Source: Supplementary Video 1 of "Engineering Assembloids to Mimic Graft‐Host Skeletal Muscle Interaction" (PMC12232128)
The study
The authors culture human neuromuscular organoids (NMOs, made from induced pluripotent stem cells) on pieces of decellularized mouse diaphragm, as a dish model of a muscle graft meeting its host. The scaffold is either bare (dSkM) or pre-seeded with human muscle progenitor cells (rSkM).

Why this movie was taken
To test the muscle compartment with acetylcholine (ACh), added during imaging at 10 µM. The supplement lists three sample types at day 35: rSkM alone (no organoid), NMO-dSkM and NMO-rSkM. The first frame is labelled rSkM and ACh 10 uM; the last has no label and shows a different field, so the samples seem to follow one another, but which sample is last is unsure. Whole samples under a fluorescence stereomicroscope; green is the calcium dye Fluo-4 (brighter when calcium rises), with organoids lacking GFP used for such imaging. Acquired at 5 frames per second, shown at 100; no clock visible in the two frames seen. Scale bar 1 mm. The time of ACh addition within the movie is not stated.

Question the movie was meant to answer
What, if anything, changes in fluorescence and tissue movement around ACh addition, and does it differ between sample types?

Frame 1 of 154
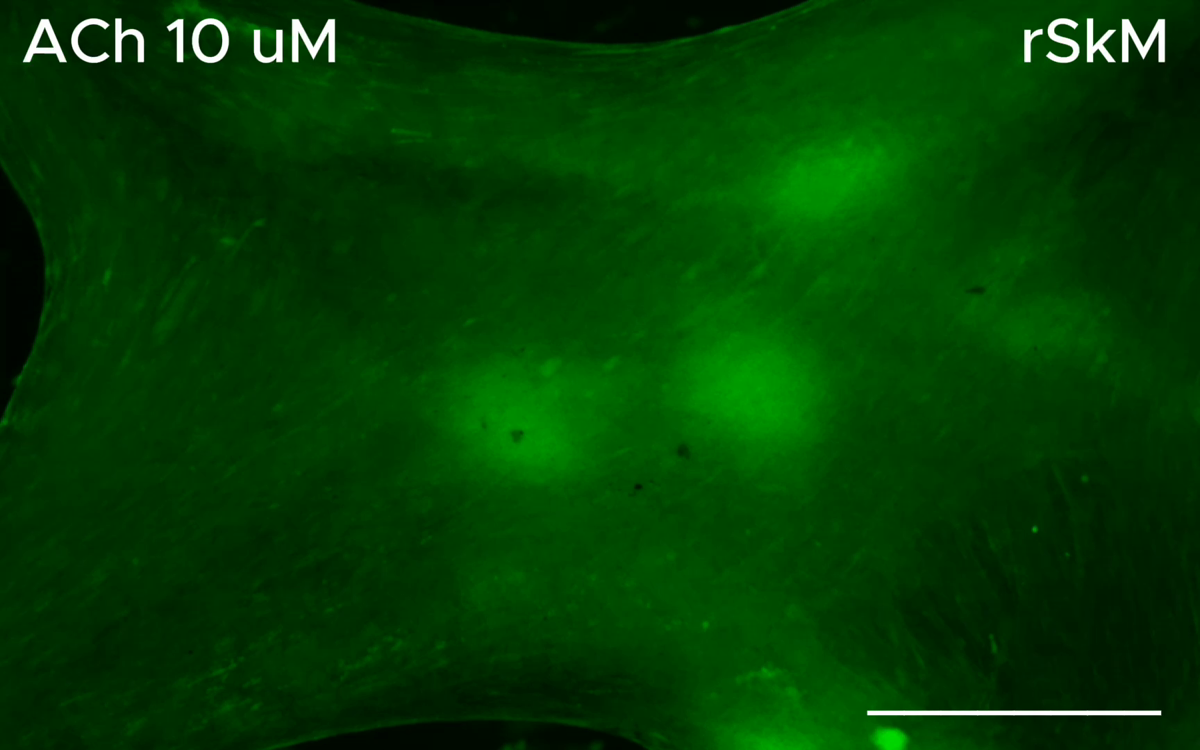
This is rebuilt muscle without an organoid: human muscle progenitors living in the matrix of a decellularized mouse diaphragm. By day 35 many have probably fused into multinucleated myotubes, though Fluo-4 alone cannot separate these from unfused progenitors. The fine, locally parallel streaks suggest elongated cells following the scaffold's old fibre tracks, and the smoothly concave free edges fit a sheet held under tension between attachment points.

In skeletal muscle generally, ACh opens nicotinic receptors and depolarizes the membrane; the voltage sensor Cav1.1 then triggers RyR1 to release calcium from the sarcoplasmic reticulum, and that calcium lets myosin pull on actin. With no organoid to supply motor neurons, added ACh tests the muscle cells directly: whether they have receptors, coupled calcium stores and working sarcomeres. Success would appear as a rapid Fluo-4 rise, with shortening if the contractile machinery is mature.

For now the cells show a low, fairly even Fluo-4 signal, compatible with resting calcium. Several diffuse brighter patches, roughly half a millimetre wide, are more likely thicker or denser cell masses blurred by widefield imaging than local calcium release, but one frame cannot decide. Nor does it show whether ACh has already arrived, so this is only a provisional baseline.

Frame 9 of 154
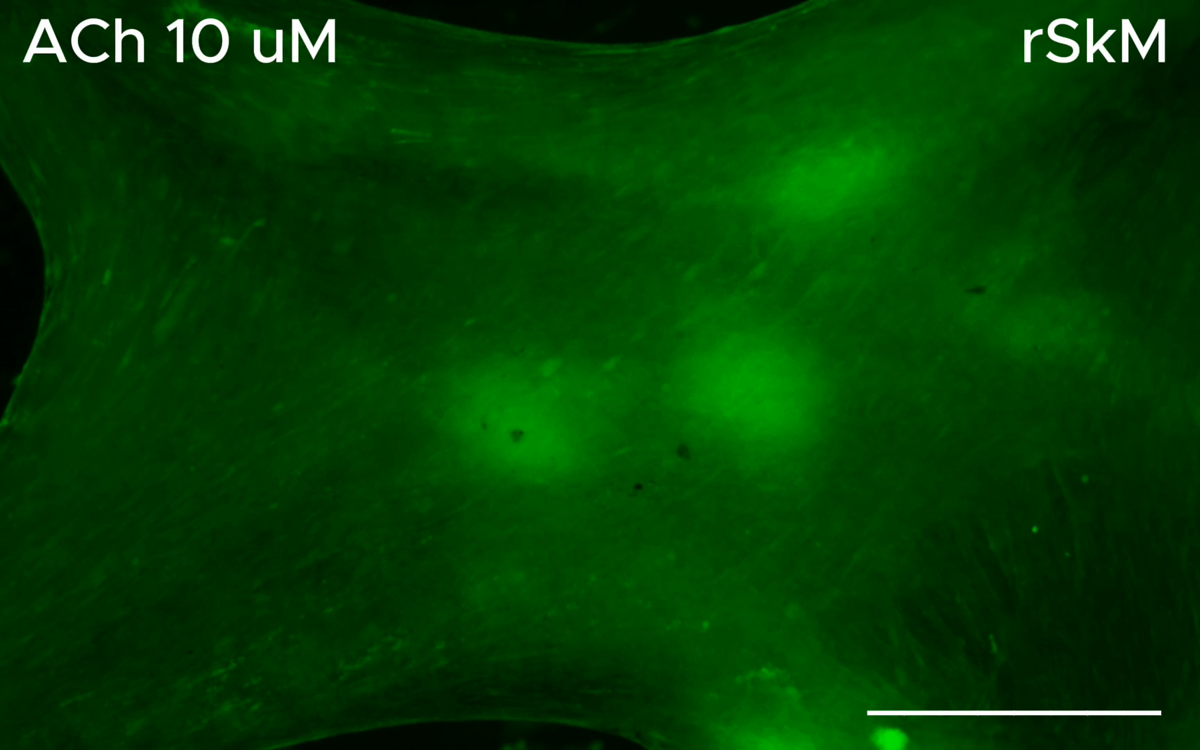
The rebuilt muscle stays quiet over this interval. Its myogenic cells hold a steady Fluo-4 signal, with no flash, travelling wave or lasting rise, and the streaks and free edges keep their positions, so I see no sign of shortening. Eight acquired frames would cover about 1.6 s, or longer if the video skips frames. That is enough to say that no transient occurs in this window, but too short to exclude cells that fire spontaneously only now and then.

The broad bright patches keep their shape and intensity, which strengthens the earlier reading that they are thicker cell masses, although steadily raised calcium in them is not excluded.

This stillness cannot yet be scored as a failed ACh response. The drug may not have been added or reached the cells; if it has, too few cells may have functional receptors and coupled calcium stores.

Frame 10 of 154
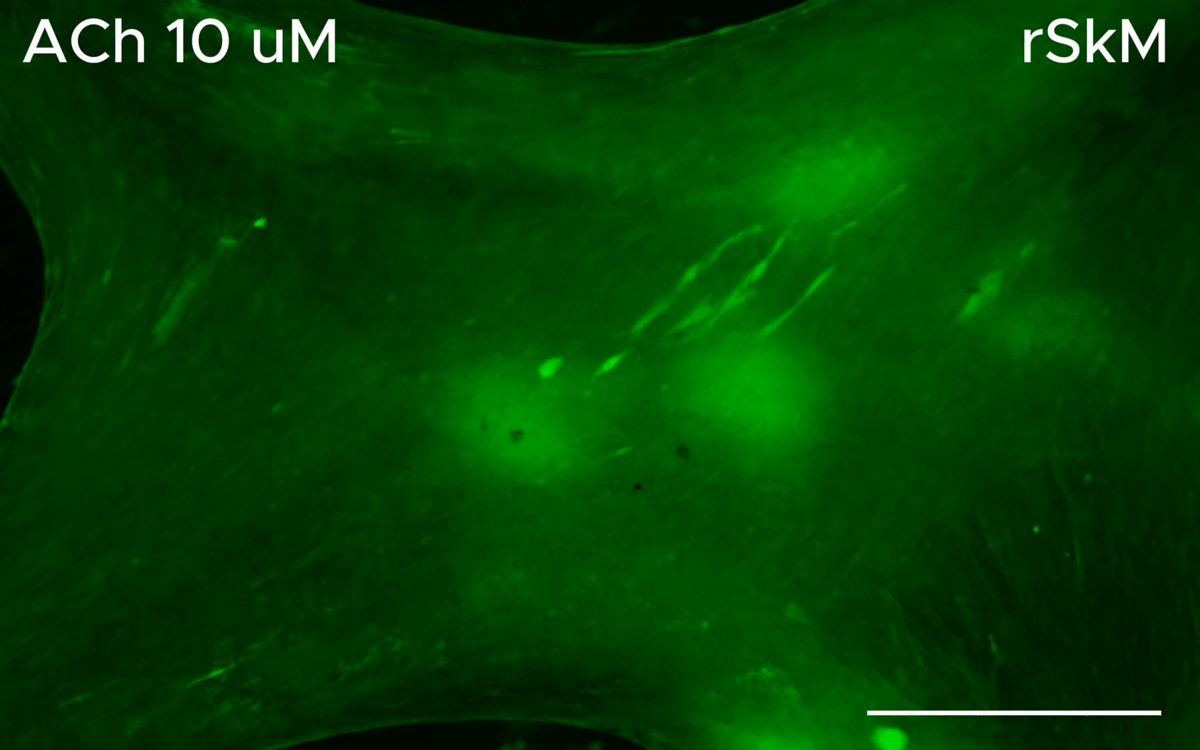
A sparse set of elongated muscle cells raises its calcium abruptly: within one frame, cells that were barely visible brighten by 30 to 40% in Fluo-4. Several are slender strands up to about half a millimetre long, lying along the scaffold's grain, which makes multinucleated myotubes more likely than single progenitors. Others light up near the left and right sides, so cells nearly 3 mm apart rise almost together.

That synchrony points to a shared trigger, most likely ACh arriving by bulk mixing, opening nicotinic receptors and releasing stored calcium. In human myotubes, a cholinergic agonist raises calcium and the nicotinic blocker tubocurarine reduces that rise (PMC13264364). Pipetting force or a cut in the recording could also explain the sudden step, since the addition time is unknown.

Most of the sheet, thick patches included, brightens only faintly, by about 4% on average. Part of this may be a weak response in many cells, but it is strongest in a hazy band crossing the right side that follows no cell outline, so moving solution probably contributes. The strong responders may be the more mature cells, with both receptors and coupled stores. The sheet shifts by only about 2 µm and its free edges hold, so it does not visibly contract as a whole.

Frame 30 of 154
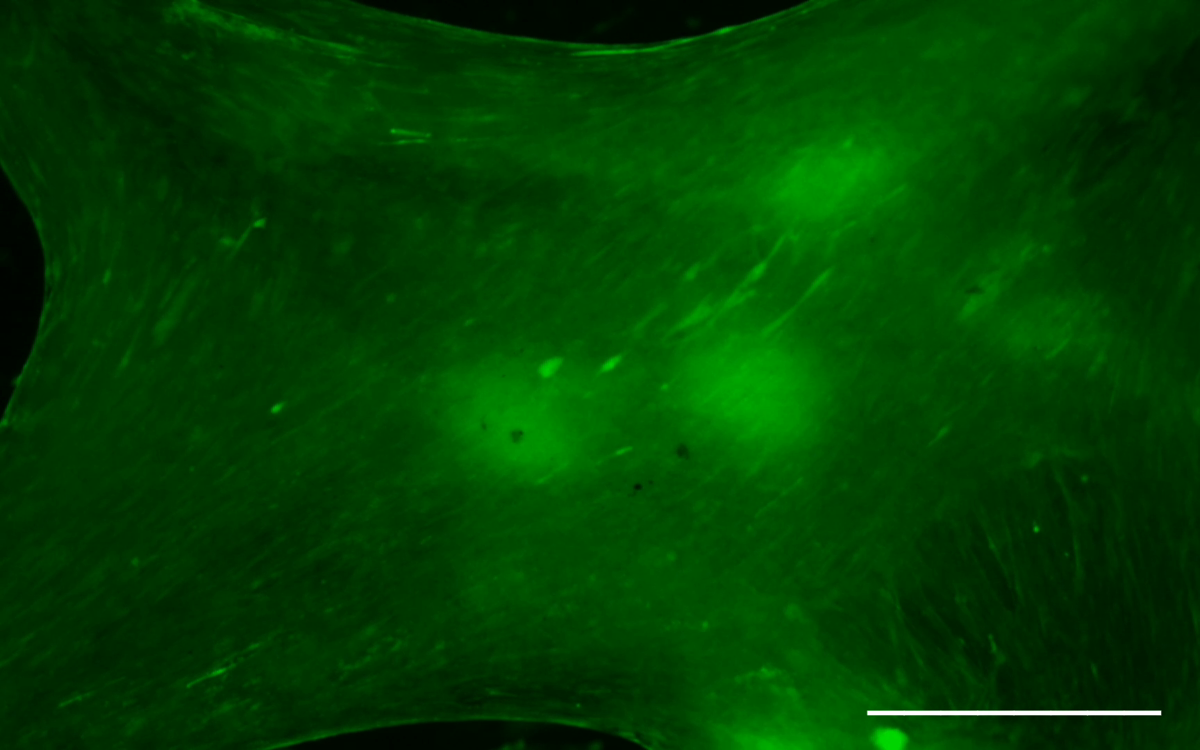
The responding muscle cells are now clearing their calcium, while a second, slower response builds through the surrounding sheet. The strand near the left free edge has lost about 60% of its rise, and the central strands and the right-hand cell nearly half, with several segments still bright. This staggered decline over at least 4 s supports a real calcium transient and argues against a lighting or focus change. SERCA pumps are probably refilling the sarcoplasmic reticulum while desensitizing receptors and inactivating Cav1.1 curb further release. The hazy band over the right side slides outward within the first frames, as moving solution would, which fits fluid arriving with the trigger.

Meanwhile, many small cells that were hardly visible become distinct across the sheet, most clearly along the upper edge and in the lower right, where Fluo-4 climbs to about 12% above rest. The slow rise may come from less mature or unfused cells, using IP3-linked release or calcium entry, or from ACh reaching deeper layers later; Fluo-4 cannot separate these.

The free edges and dark specks hold essentially still, so calcium rises without visible whole-sheet contraction.

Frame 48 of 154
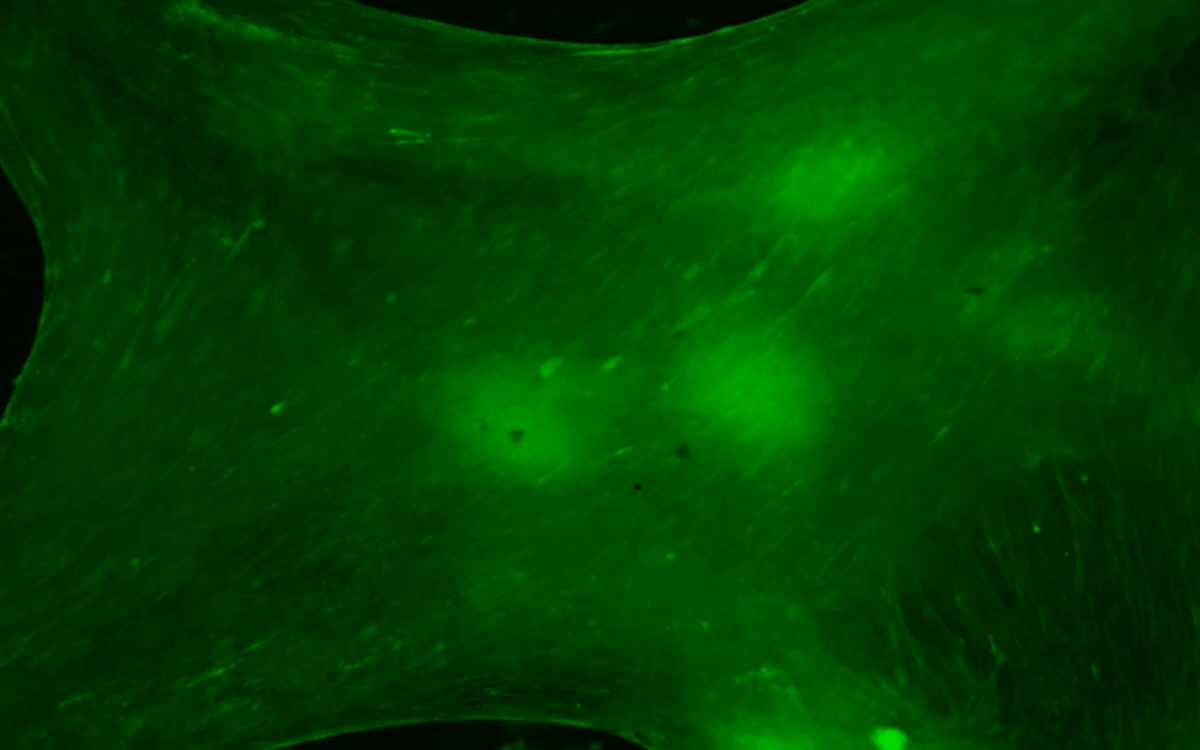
The muscle cells keep clearing their calcium, and no new wave of activation replaces it. The long central strands fade steadily from frame to frame into faint segments, and the compact cells beside them dim more slowly. At 5 frames per second this adds at least 3.6 s, so the whole decline has lasted over 7 s, far longer than a single twitch transient in mature muscle. Receptors held open by lingering ACh, continued calcium entry or limited SERCA capacity in immature cells could each explain the slow tail. None of the strands fires again, which fits receptor desensitization, though the ACh level is unknown.

The slower, wider response has stopped building: many small cells along the upper edge and lower right remain distinct, but most are level or slightly dimmer. The thick patches barely change.

The free edges hold still, and cells and landmarks across the sheet stay within about 5 µm of where they began. Either few of the activated cells have working sarcomeres, or their force is too small to move the scaffold.

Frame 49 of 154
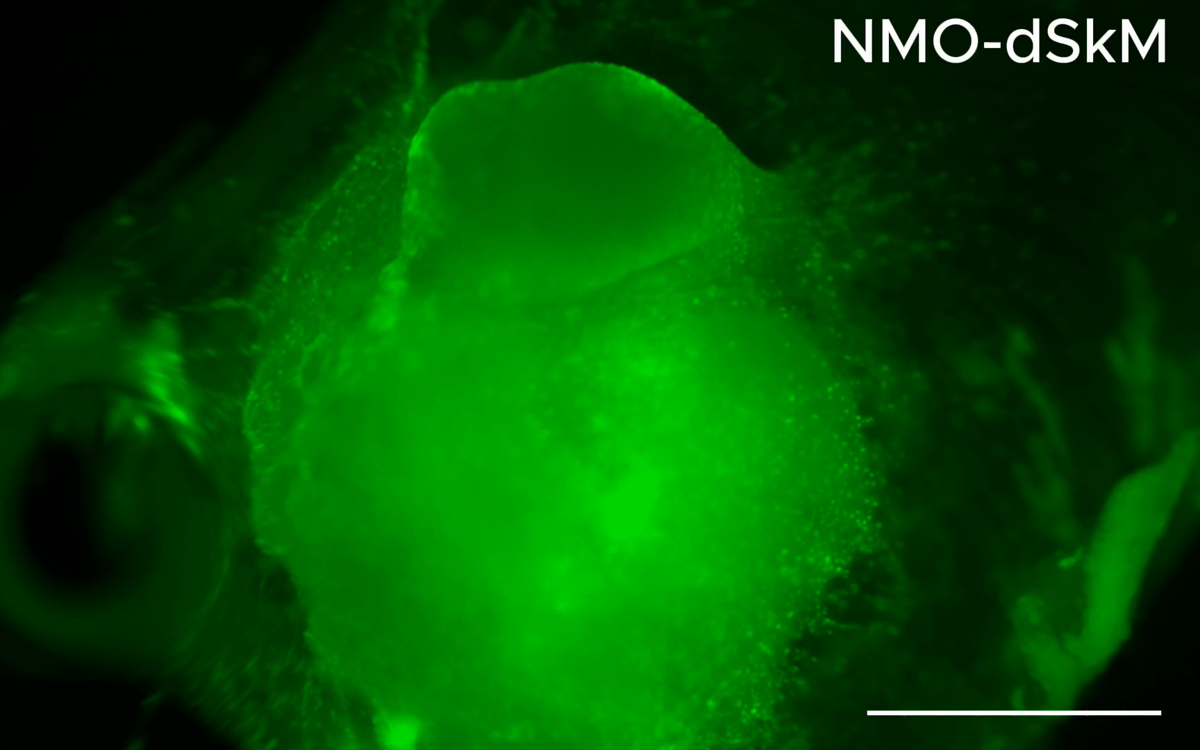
This is now a different tissue, so the jump in Fluo-4 is not a response. A neuromuscular organoid about 2 mm wide sits on bare decellularized diaphragm, and without pre-seeded progenitors, any muscle here should derive from the organoid. NMOs generally contain spinal neurons, glia and skeletal muscle, so ACh could now act on muscle directly or also through neurons with cholinergic receptors.

Small, separate cells crowd the organoid's margin, and fine strands extend beyond it, especially on the right, which suggests that cells and processes are colonizing the matrix. Whether they are neurites, glia or myogenic cells cannot be told from calcium dye. The smooth, dimmer lobe at the top, about 1 mm across, may be a distinct compartment, perhaps neural or cystic.

The organoid's bright core probably reflects thickness and dye load more than high calcium, so its brightness cannot be compared with rSkM. The rSkM sequence ended without visible whole-sheet contraction; this frame serves only as a starting point, with ACh status unknown.

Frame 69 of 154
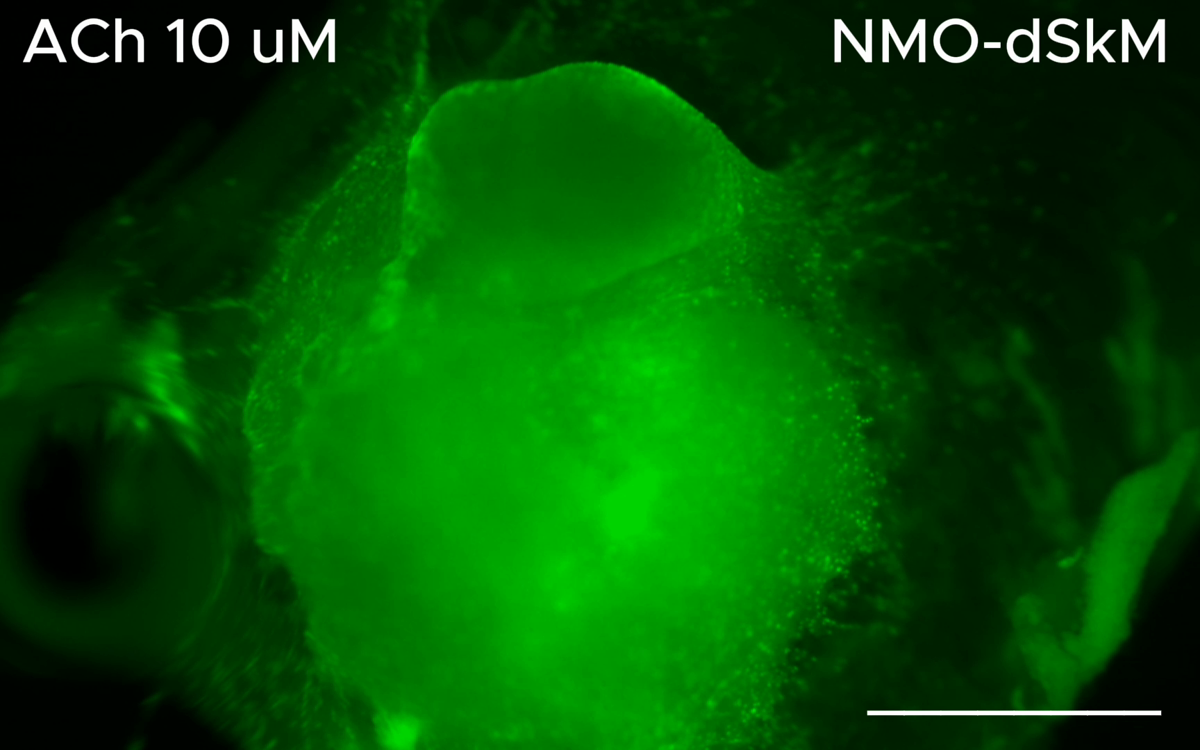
Cells at the organoid's right shoulder and along the smooth lobe's outer rim raise their calcium, and the ACh caption, absent in the last frame, makes that frame a likely pre-drug baseline. The tissue is unchanged when the caption first shows. Within the next second, cells at the crease beside the lobe brighten first, followed a frame later by the cells fanning into the matrix. Activation then builds along the rim, from the shoulder over the top of the lobe, more slowly. By 2 s after the first frame the crease and fan have peaked, by about 6 to 7%, and they decline; the top of the rim, near 10%, has not yet begun to fall.

This quick local rise with a slower spread fits ACh-triggered calcium entry or release, followed by clearance. The spread could be ACh reaching successive cells or signalling between them. The responders could be organoid-derived myotubes with nicotinic receptors, but neurons or glia with cholinergic receptors are also possible.

The core shows no rise, although its thickness and dye load could hide responses. The fanning cells shift a few micrometres toward the organoid as they light up, which may be slight shortening or settling after solution moved; the organoid as a whole keeps its outline. Activation is patchier than in rSkM, without its long aligned strands, perhaps because fewer mature muscle cells populate the bare scaffold.

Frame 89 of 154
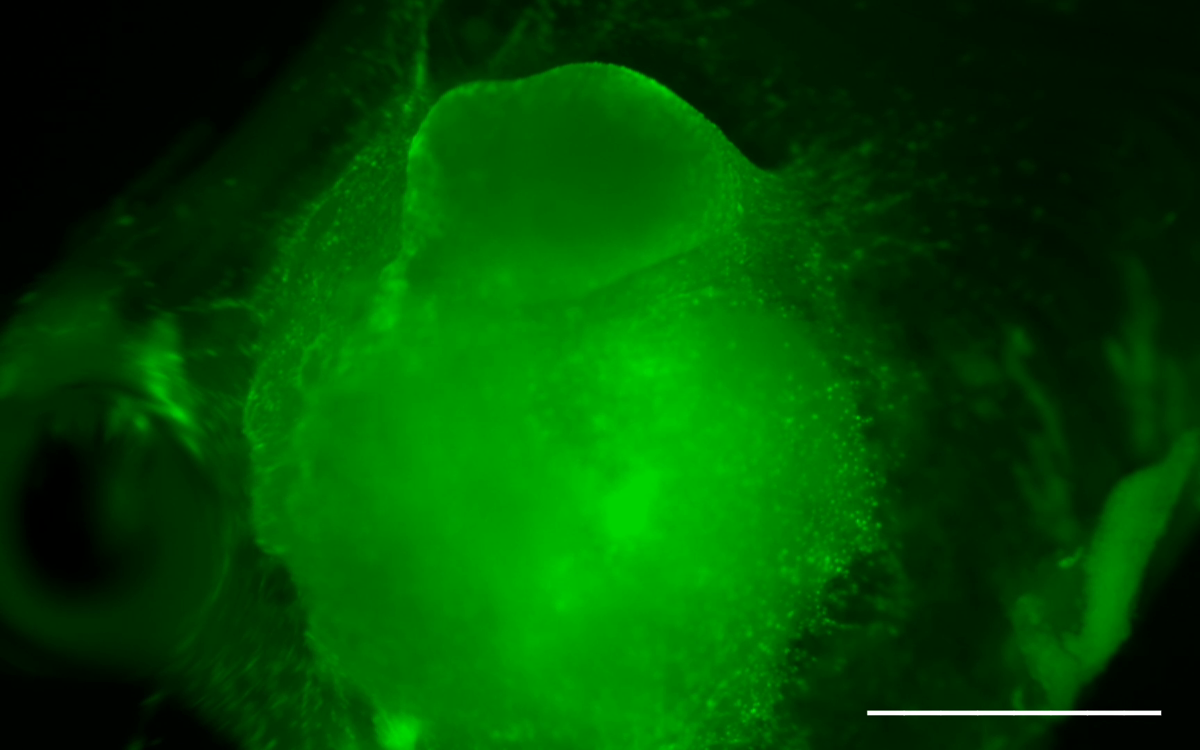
The organoid's activated cells are clearing their calcium, and no second round of activation replaces it. In the 4 s covered here (at 5 frames per second), the crease beside the smooth lobe and the small cells fanning into the matrix fall back to about their starting Fluo-4 level. The lobe's outer rim, which responded later, also clears later: the top of the rim peaks early in this interval and by its end still keeps more than half of its rise. The core and the outlying scaffold dim slightly as well, which is probably bleaching or dye loss and makes the recovery look a little more complete than it is.

The caption's disappearance need not mean ACh was removed. If it is still present, desensitized receptors could explain why no cell fires again; alternatively, few cells may be able to respond.

Nor is there sign of a self-sustaining circuit: repeated firing of motor neurons onto muscle should produce recurring flashes, and none appears at this scale, although the thick core could hide small ones.

The fine strands bridging the organoid's left margin to the scaffold hold their length and position, as does the margin itself, so no contraction of the whole organoid is visible.

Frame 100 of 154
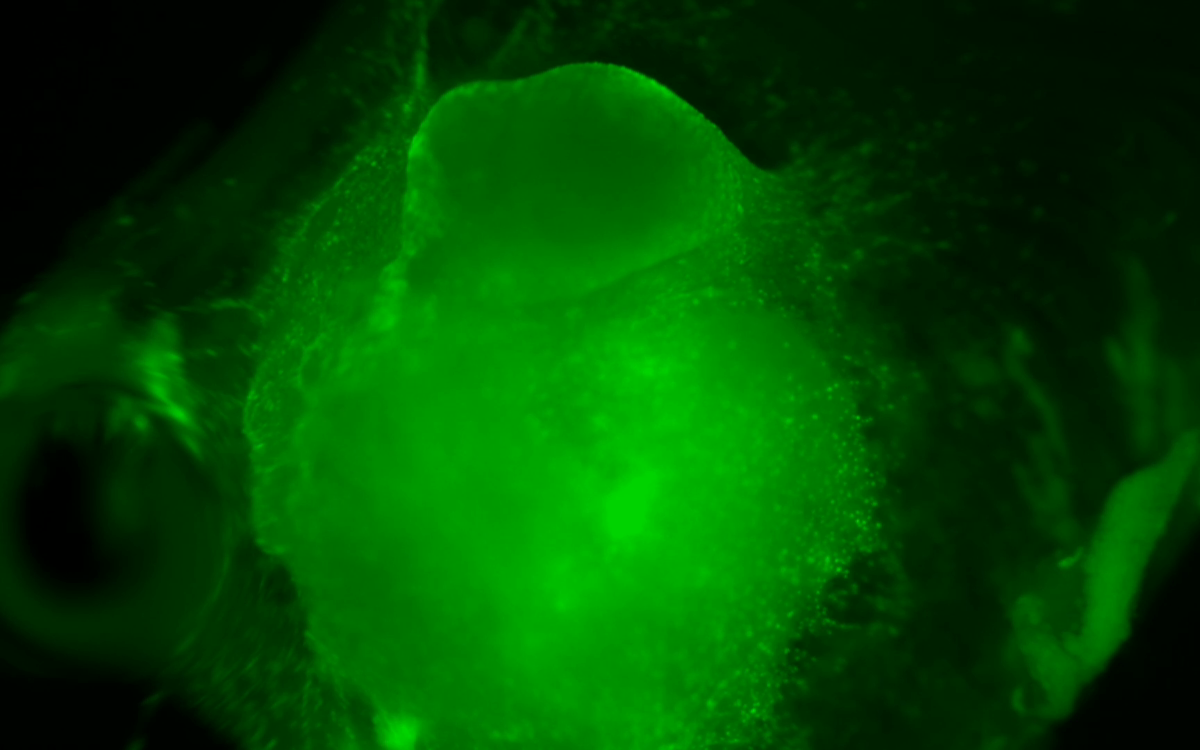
The organoid finishes clearing its calcium: over another 2.2 s at the stated acquisition rate, the lobe's rim, the last part still raised, loses most of its remaining signal, and neither the crease nor the small cells along the right margin fire again. The calcium response therefore remains a single episode, fast at the crease and slower at the rim, with a decline lasting at least 6 s. Any ongoing input from motor neurons is too weak, too infrequent or too deep in the tissue to register here.

The long decline suggests that calcium entry tapers off only gradually or that pumping is slow in these cells. Everything else dims together by about 1%, including scaffold without responding cells, so that part is probably bleaching or dye loss. Desensitized receptors or a small pool of responsive muscle cells remain possible reasons for the lack of further firing, and this interval does not separate them. The margin, its bridging strands and the outlying cells in the matrix stay in place, so there is still no sign of contraction of the whole organoid.

